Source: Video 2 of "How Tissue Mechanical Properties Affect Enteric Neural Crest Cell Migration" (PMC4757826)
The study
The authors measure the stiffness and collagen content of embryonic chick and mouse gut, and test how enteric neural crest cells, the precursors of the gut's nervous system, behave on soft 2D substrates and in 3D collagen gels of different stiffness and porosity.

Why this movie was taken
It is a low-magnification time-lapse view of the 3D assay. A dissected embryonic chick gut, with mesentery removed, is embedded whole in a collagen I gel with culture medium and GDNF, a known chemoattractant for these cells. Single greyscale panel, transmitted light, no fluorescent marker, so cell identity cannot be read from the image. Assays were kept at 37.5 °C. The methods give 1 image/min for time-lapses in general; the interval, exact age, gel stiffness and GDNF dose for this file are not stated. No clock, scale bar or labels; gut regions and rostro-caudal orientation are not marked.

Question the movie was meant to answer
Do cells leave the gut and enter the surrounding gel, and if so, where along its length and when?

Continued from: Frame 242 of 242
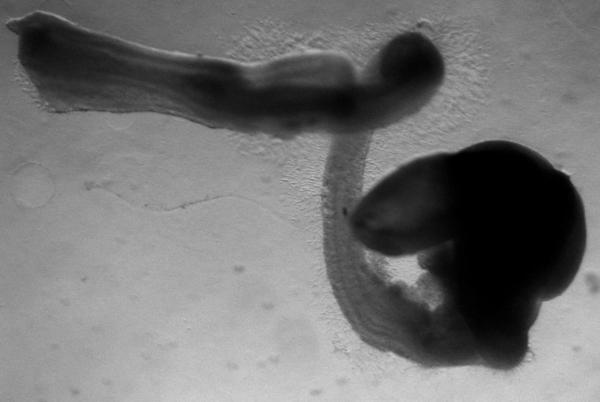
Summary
A chick gut explant in GDNF-containing collagen gradually releases what are probably motile cells. Such cells must cross the wall, grip fibres and pull themselves through pores. Times are frame numbers: 242 frames would span about 4 h at one image per minute, but the interval is not stated.

The slender tube has a fine serrated margin at frame 1. Its teeth lengthen from about frame 20, and clear spikes stand by 34–48 on the tube next to the broad segment, with bristles on that segment's rounded end and neighbouring bulge. From about 83 these become loose granular zones. The tube's outer bend, the broad segment's lower edge and the cut end join by about 114, the tube's middle by about 176, and the opaque mass's small lower lobe bears short spikes from about 186. Halos extend roughly one tube width by 201 and keep advancing to the end. The tube keeps its calibre, which favours crawling over squeezing.

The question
The movie answers this partly. Cells very probably leave the gut: attached spikes (frames 34–71) become broad granular zones, partly separate from the wall (114–242). The paper's higher-magnification companion movie of a gut explant shows elongated cells growing out as similar spikes, some then lying free in the gel, which supports this reading. Exit is earliest and farthest around the rounded end, its bulge and the adjacent tube. Most of the shaft and opaque mass show no clear exit. Granular tissue lined the inner bend at frame 1, so its presence is not evidence, but the gel gap there later shrinks by about a third and fills with streaks, so some entry is likely. Real times, cell identity, axis orientation and GDNF dependence remain unresolved, as does the moment single cells detach.

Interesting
First, exit is patchy. It is strongest around the possible caeca, but the outer bend starts long before the nearer middle of the tube, so distance from the caeca alone does not explain it. Local wall gaps, cutting damage or patches of motile cells could. The pattern is clear, its cause is not. Staining for SOX10 or HNK-1, mesenchymal markers and laminin, with GDNF-free and RET-inhibited guts, would test it.

Second, specks in the gel beyond the opaque mass, beyond the rounded end and below the tube creep toward the explant by up to about a quarter of a tube width, more than the neighbouring gut edges move, while the rounded end becomes smoother and draws in slightly. Crest cells invading collagen do pull beads toward themselves (PMC12876838). Yet the creep starts before obvious outgrowth, so contraction of the gut wall or shrinkage of the gel could contribute. I am fairly confident of the motion, less of its cause. Beads in gels with and without a gut, with blebbistatin, would separate these.

Third, the leading edge keeps moving at a similar pace from about 83 to the end, with no plateau. At a tube width of 200–300 µm and one image per minute, that is tens of micrometres per hour up to about 100, comparable with crest cells in mouse gut (mean about 64 µm per hour near the wavefront, PMC4101823). The scale is a guess, so this is only a consistency check; a scale bar and labelled-cell tracking would settle it.

